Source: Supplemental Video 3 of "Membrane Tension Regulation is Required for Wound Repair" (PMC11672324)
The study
The authors use a two-photon laser to make a small wound in the plasma membrane of cultured human umbilical vein endothelial cells (HUVEC), film the response, and examine how membrane trafficking, including exocytosis and endocytosis, and membrane tension relate to repair.

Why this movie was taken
It compares two proteins of clathrin-mediated endocytosis in the same wounded cell. EGFP-Amphiphysin-1 (green) is a late-stage marker, linked to vesicle fission; DsRed-Clathrin light chain A (red) is an early-stage marker. Overlap looks orange to yellow. Single panel, confocal, untreated cell. The red triangle and small yellow circle mark the laser target (about 2.5 µm²); white arrows were added by the authors. The printed clock (min:s) runs from -00:02 to 02:32, with wounding at 0; 100 frames, so about 1.56 s apart. Scale bar probably 10 µm, as in the companion movies.

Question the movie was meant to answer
Does the distribution of either marker change after a laser wound, where and when, and do the two markers coincide?

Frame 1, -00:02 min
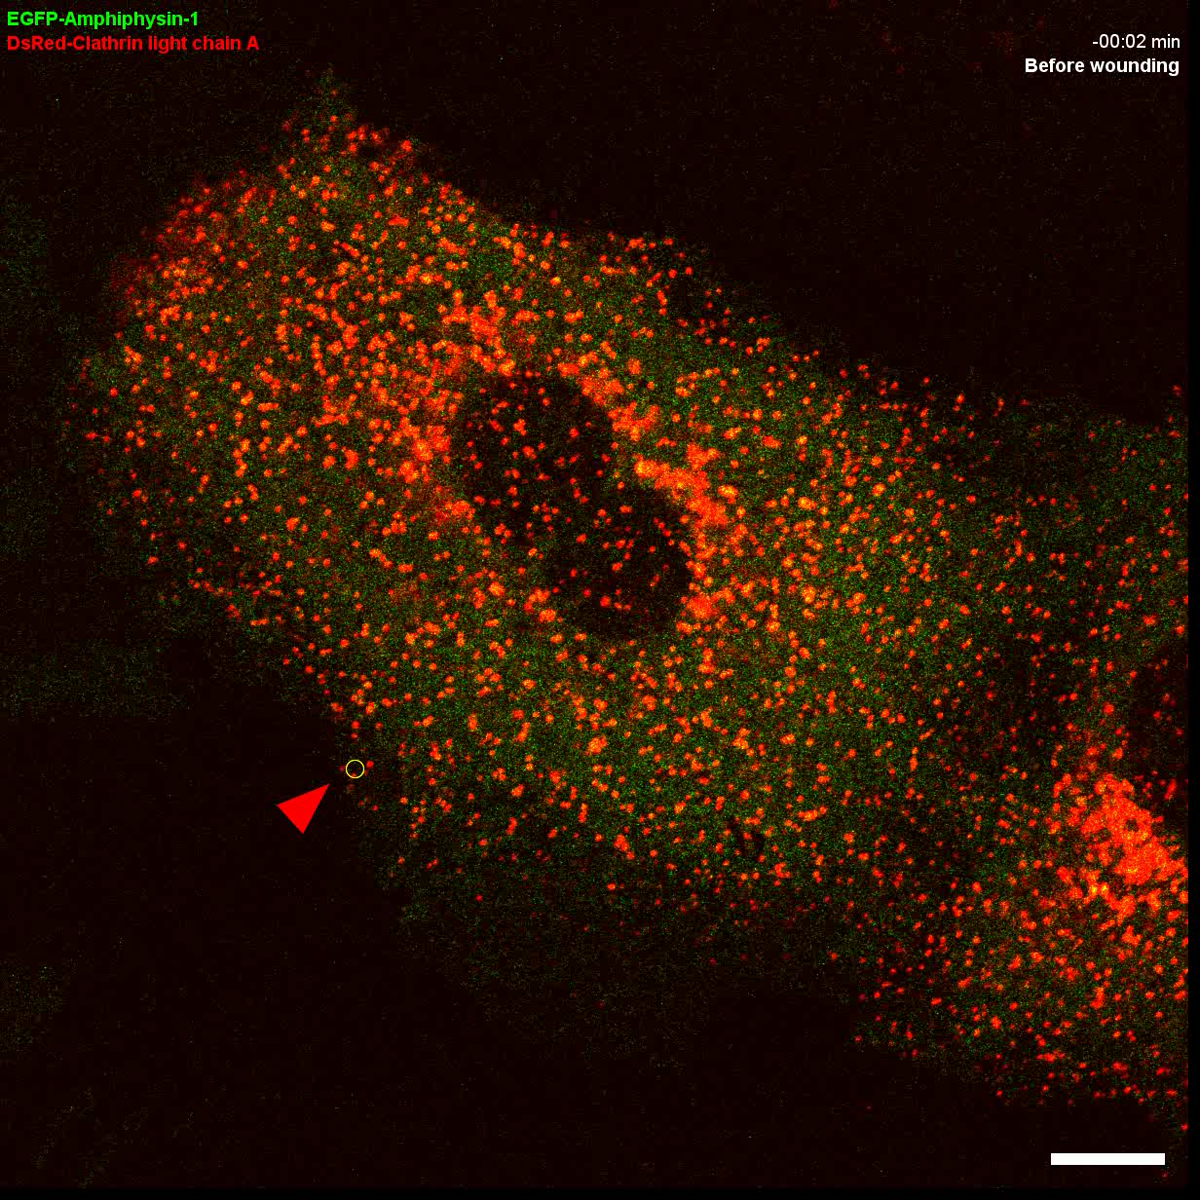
This is a resting endothelial cell whose clathrin machinery is working before its plasma membrane is cut. Clathrin assembles coats on the plasma membrane, and also on the trans-Golgi network and endosomes. In other cells, amphiphysin joins late: its BAR domain binds the curved neck of a pit and it helps bring in dynamin, which cuts the vesicle free. Until then, much of it waits in the cytosol.

The frame fits that division. Clathrin forms hundreds of separate puncta across the cell, probably coated pits and vesicles, and denser clusters beside the nucleus, probably Golgi and endosomal pools. Puncta over the otherwise dark nucleus probably sit on the membrane above or below it. Amphiphysin is mostly a dim, diffuse haze that is largely excluded from the nucleus, with no strong puncta or patch of its own. Many clathrin spots look orange, suggesting some amphiphysin there, although channel bleed-through could contribute.

The laser will hit the thin margin of the cell, where neither marker is enriched. A tear there should admit calcium and may change membrane tension, both of which can alter endocytosis. The test is whether amphiphysin leaves the cytosol for membrane, near the wound or cell-wide, and whether it does so at clathrin sites.

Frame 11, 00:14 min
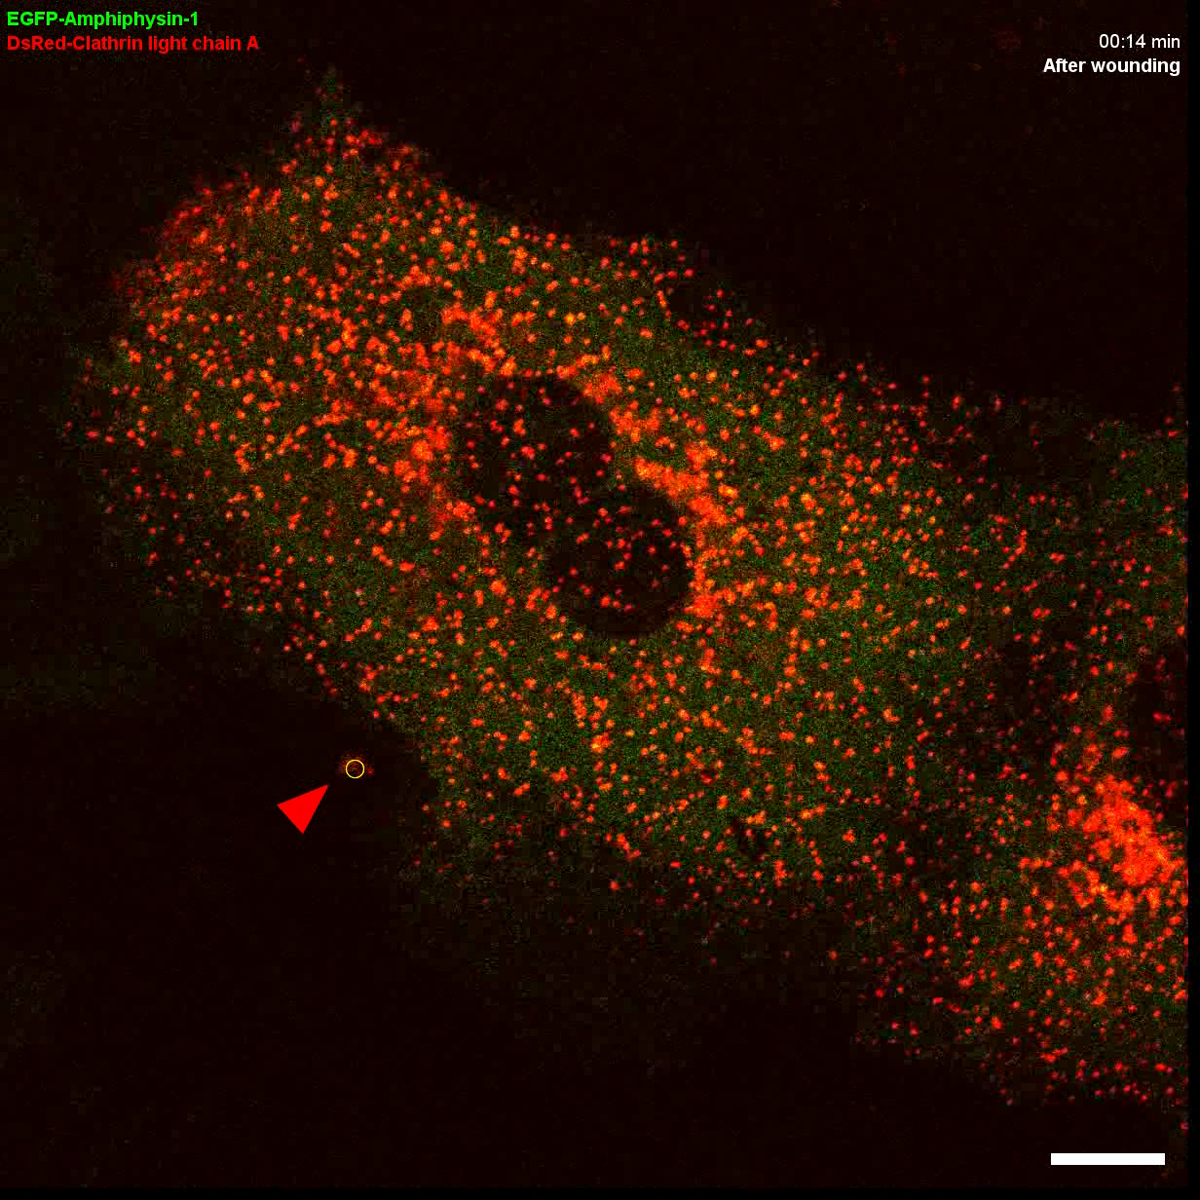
The wounded cell pulls its damaged margin back, and its endocytic machinery has not otherwise reorganised in the first 14 seconds. The thin margin beside the target clears within about a second of the hit, then keeps withdrawing. By 14 seconds roughly 50 µm² has been lost, leaving a dark notch whose deepest edge lies about 10 µm from the target. Clathrin puncta bordering it slide away from the wound by about 1 µm, and the movement fades to nothing 35 µm away. Coats moving together, more the nearer they lie, suggest a cortex recoiling or contracting around the cut, which laser bleaching alone cannot produce. Lost cytosol may add to the clearing. The faint clathrin-channel glow at the target is more likely laser-damaged material than recruited coats.

Clathrin forms no stream toward the wound; the coats nearby move the opposite way. Amphiphysin stays mostly diffuse, forming no patch at the edge or new bright spots across the cell. Calcium probably began entering at once, so its arrival alone does not trigger obvious amphiphysin assembly. If recruitment comes, it probably needs slower steps, such as lipid changes, dephosphorylation, or membrane added by exocytosis lowering tension.

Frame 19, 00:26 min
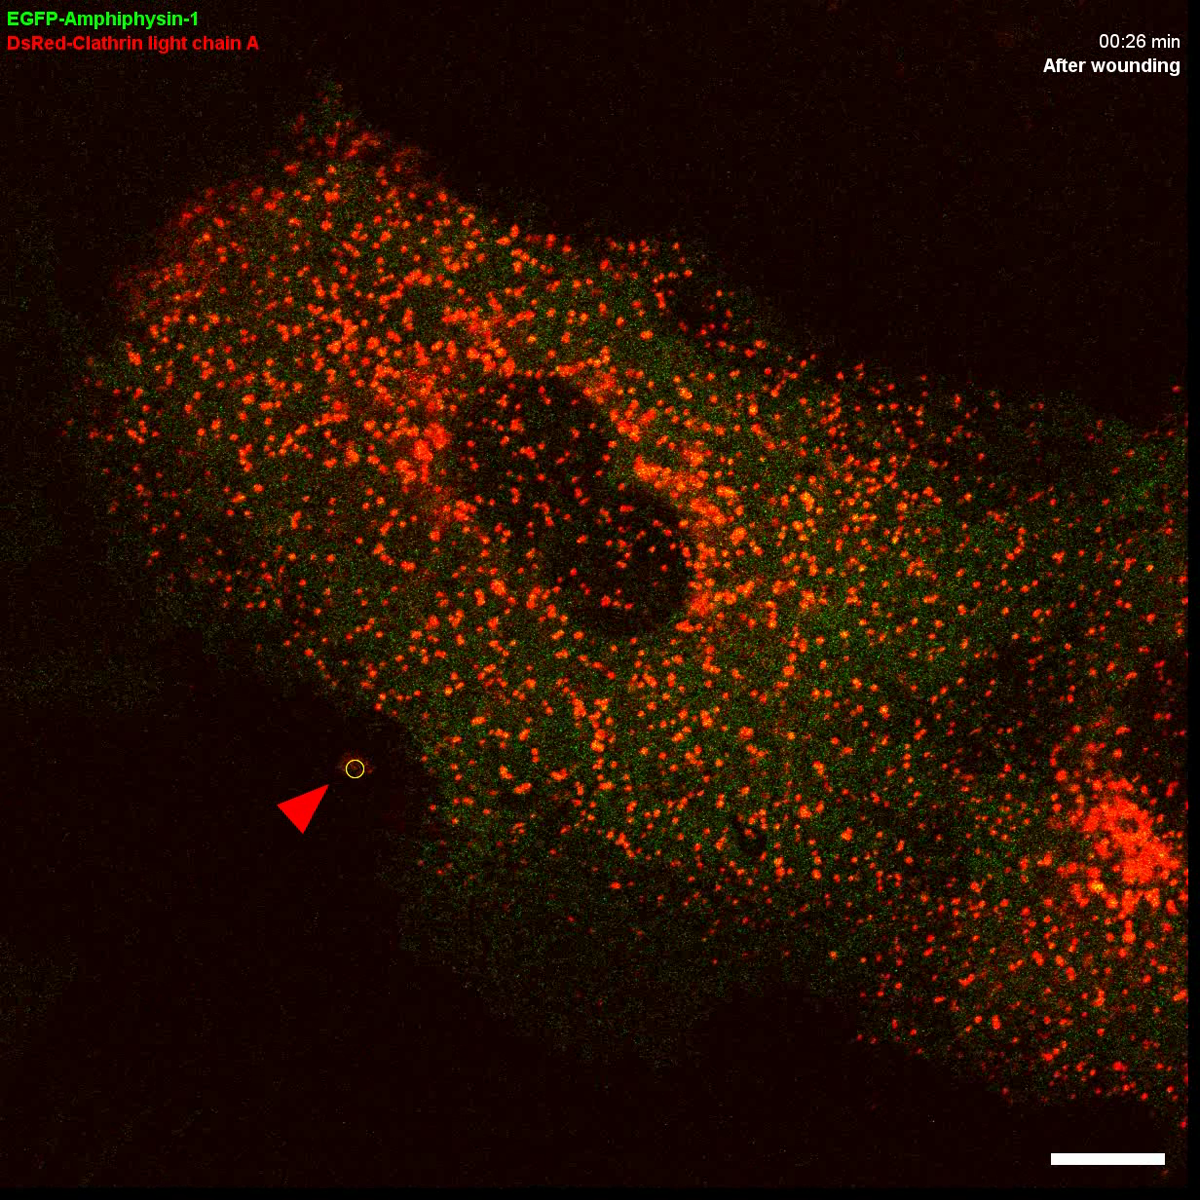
The wounded margin stops retracting and begins to turn around, while the endocytic machinery still shows no wound-directed response at 26 seconds. Clathrin puncta near the notch have been carried about 1.3 µm away from the target and now come to rest. The deepest edge of the notch has barely begun to move back. Recoil or contraction is probably spent, or now balanced by protrusion. In earlier work, laser-wounded HUVEC reseal within about 30 seconds when calcium is present (PMC10161044), so the hole may be closing at about this time, but neither marker reports that.

Amphiphysin's haze becomes dimmer and more even across the cell: the nuclear shadow is shallower, while the thin lamella next to the notch shows more signal. Amphiphysin moving from cytosol to plasma membrane could do this, but so could a focus or cell-height change toward the substrate, which the softer clathrin clusters beside the nucleus support. Recruitment is not established.

Clathrin puncta do not gather at the wound edge, and amphiphysin forms no distinct puncta, so there is no sign of a synchronized burst of late-stage pits.

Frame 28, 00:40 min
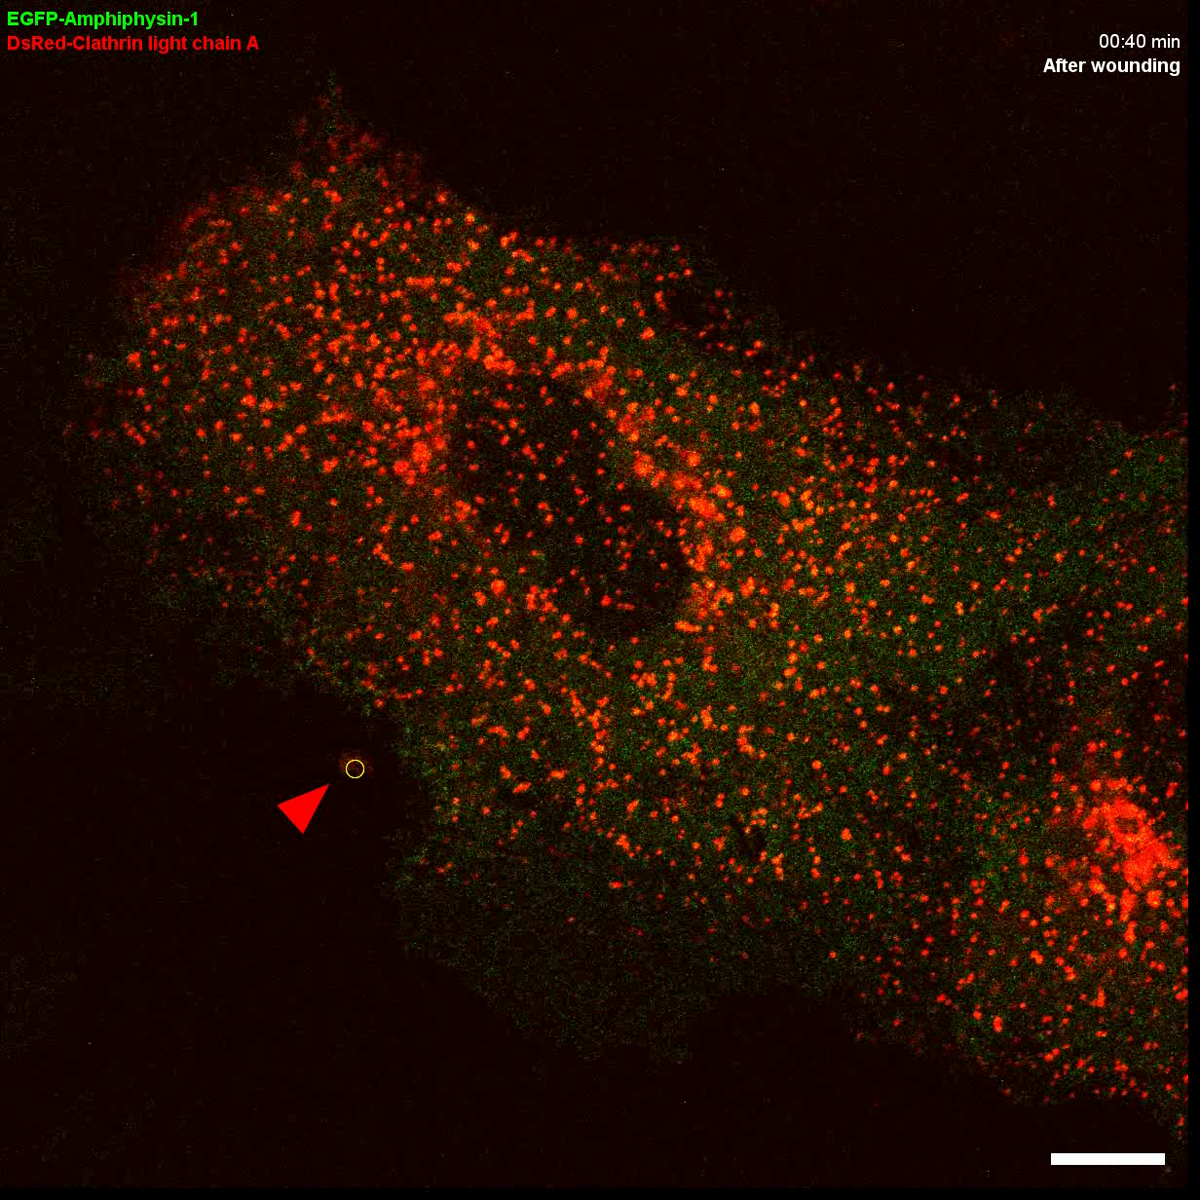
The wounded cell begins to spread its margin back into the notch, and a faint amphiphysin signal comes with it. From about 30 seconds, grainy amphiphysin appears along the edge facing the wound, and by 40 seconds it forms a thin, patchy fringe that has advanced 1–2 µm. The edge, earlier dimmer than the cytoplasm behind it, is now about as bright. Amphiphysin binding to curved or newly added membrane could produce this, but so could a thin lamella carrying cytosol. The signal is too weak to decide.

Clathrin does not join it: no coats gather in the fringe, and the puncta carried away by the recoil stay where they stopped instead of returning with the edge. This suggests that the margin advances as a new sheet of membrane over a cortex that stays put. Clathrin puncta within about 18 µm of the wound have lost roughly a quarter to a third of their brightness, against about a tenth or less in most other regions. Bleaching alone should not be so local, so coats there may be shrinking or lifting out of the focal plane. Amphiphysin still forms no clear puncta at clathrin sites elsewhere.

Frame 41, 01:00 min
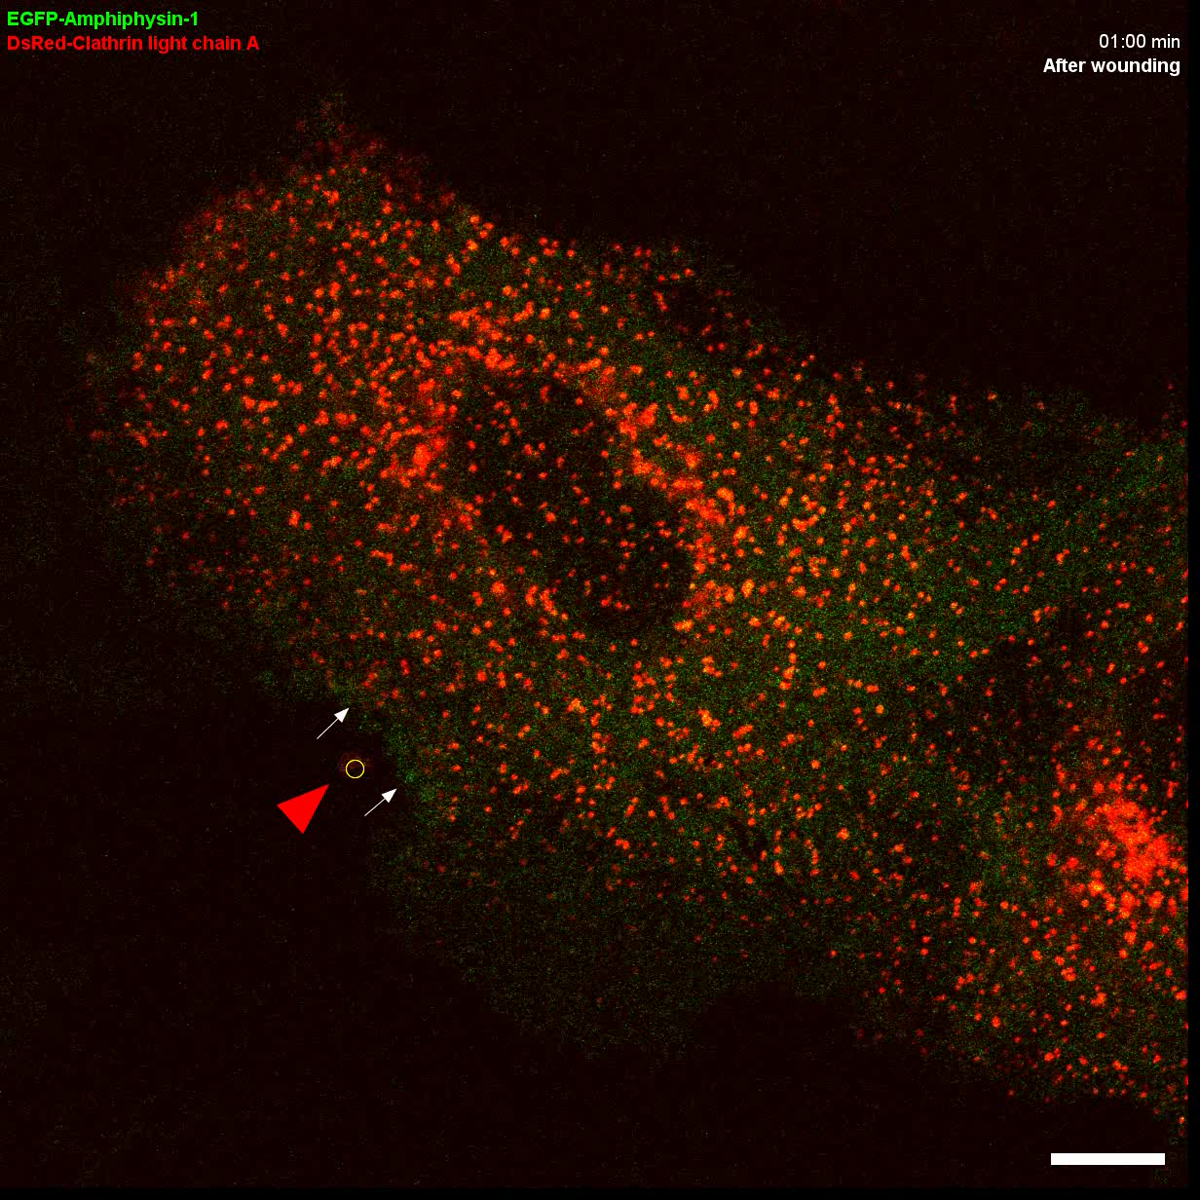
The wounded cell now holds a weak but persistent amphiphysin accumulation at the damaged margin, with no matching clathrin response. The grainy fringe seen at 40 seconds stays through the minute and becomes slightly clearer on both sides of the notch, where the authors' arrows point from 43 seconds. Persistence argues against noise. Amphiphysin's BAR domain is probably binding curved or lipid-altered membrane there, perhaps where wound membrane is being remodelled or taken up. However, the margin also creeps about 1–2 µm forward around the notch, so cytosol carried into a spreading edge could supply part of the signal.

Clathrin puncta do not collect in the fringe, and the clusters beside the nucleus stay put, so this does not look like a wave of new coated pits maturing. The nuclear shadow remains shallow and the whole-cell haze remains dim, so the cell-wide change noted at 26 seconds has not reversed and its cause is still open. Resealing cannot be judged from these markers.

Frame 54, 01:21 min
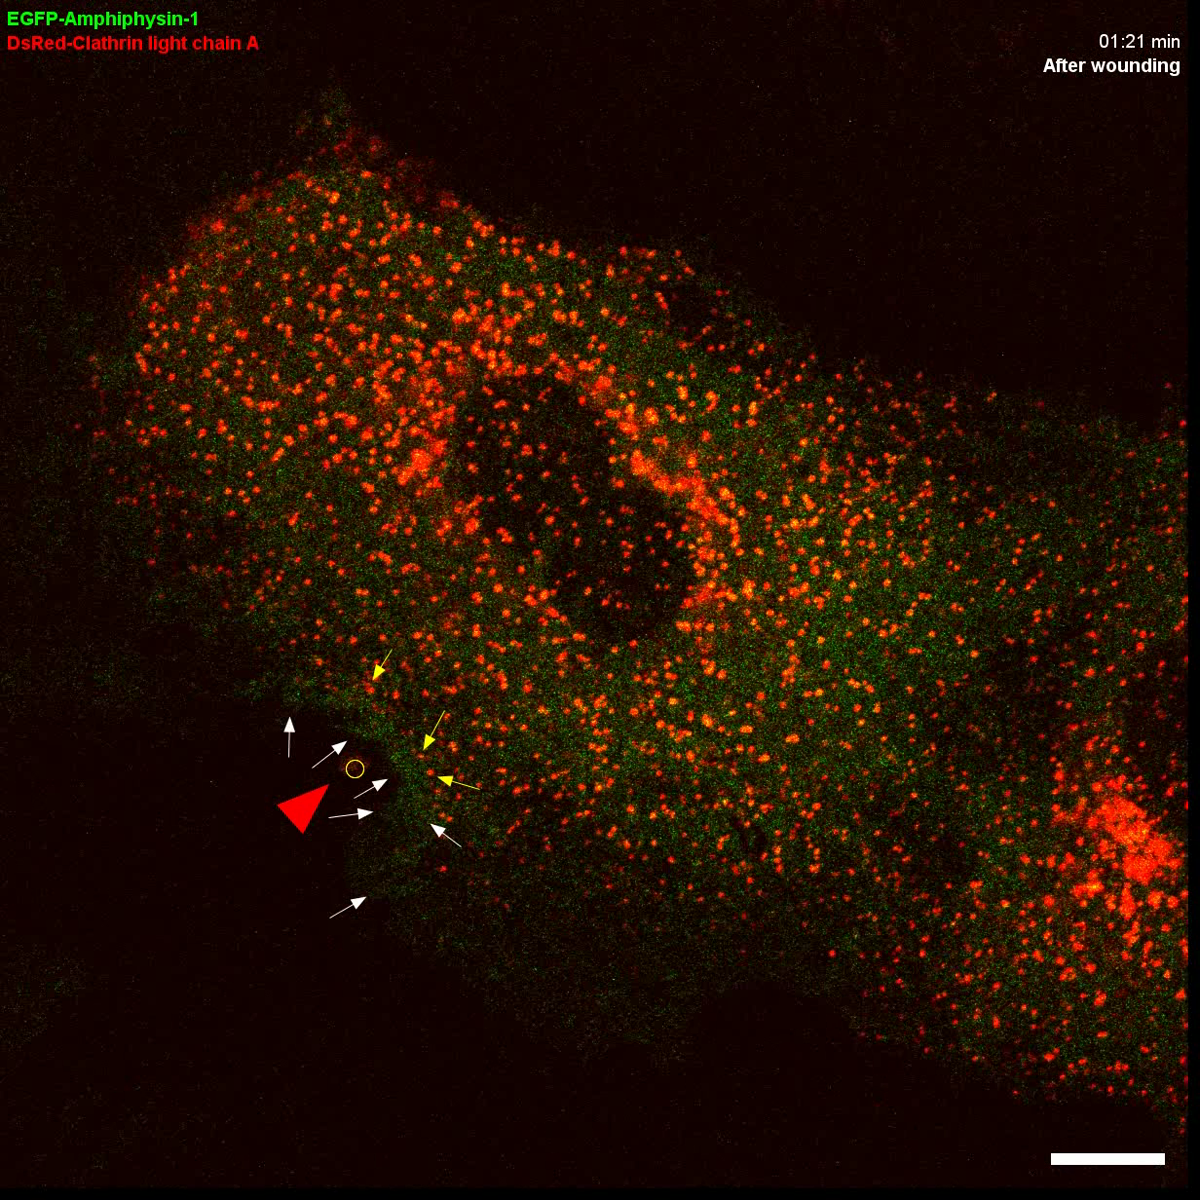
The wounded cell is now building a continuous amphiphysin-rich rim around the damage. The patchy fringe joins into a curved band a few micrometres wide, extends along the margin on both sides of the notch, and advances about 1–3 µm toward the laser target. This gradual advance strengthens the idea that the margin is spreading back, probably driven by actin, which is not labelled. Cytosol alone is a weaker explanation, because a thin edge should look dimmer than the cell body, yet along most of the rim it is at least as bright as the cytoplasm behind it. Amphiphysin is probably binding folded or tubulating membrane there, although a thick ruffle could add signal.

Clathrin remains mostly behind the band and builds no rim of its own, but it is not silent there. At the inner border, where a second set of arrows now points, one spot appears where none was visible before about 1:05, and another is just emerging at 1:21 toward the free end. Others were present earlier. New coats may therefore be forming on the membrane just behind the rim, in ones and twos rather than as a burst. Across the cell, the haze brightens and the nuclear shadow deepens again, so the earlier cell-wide change was probably focus or cell height rather than lasting recruitment.

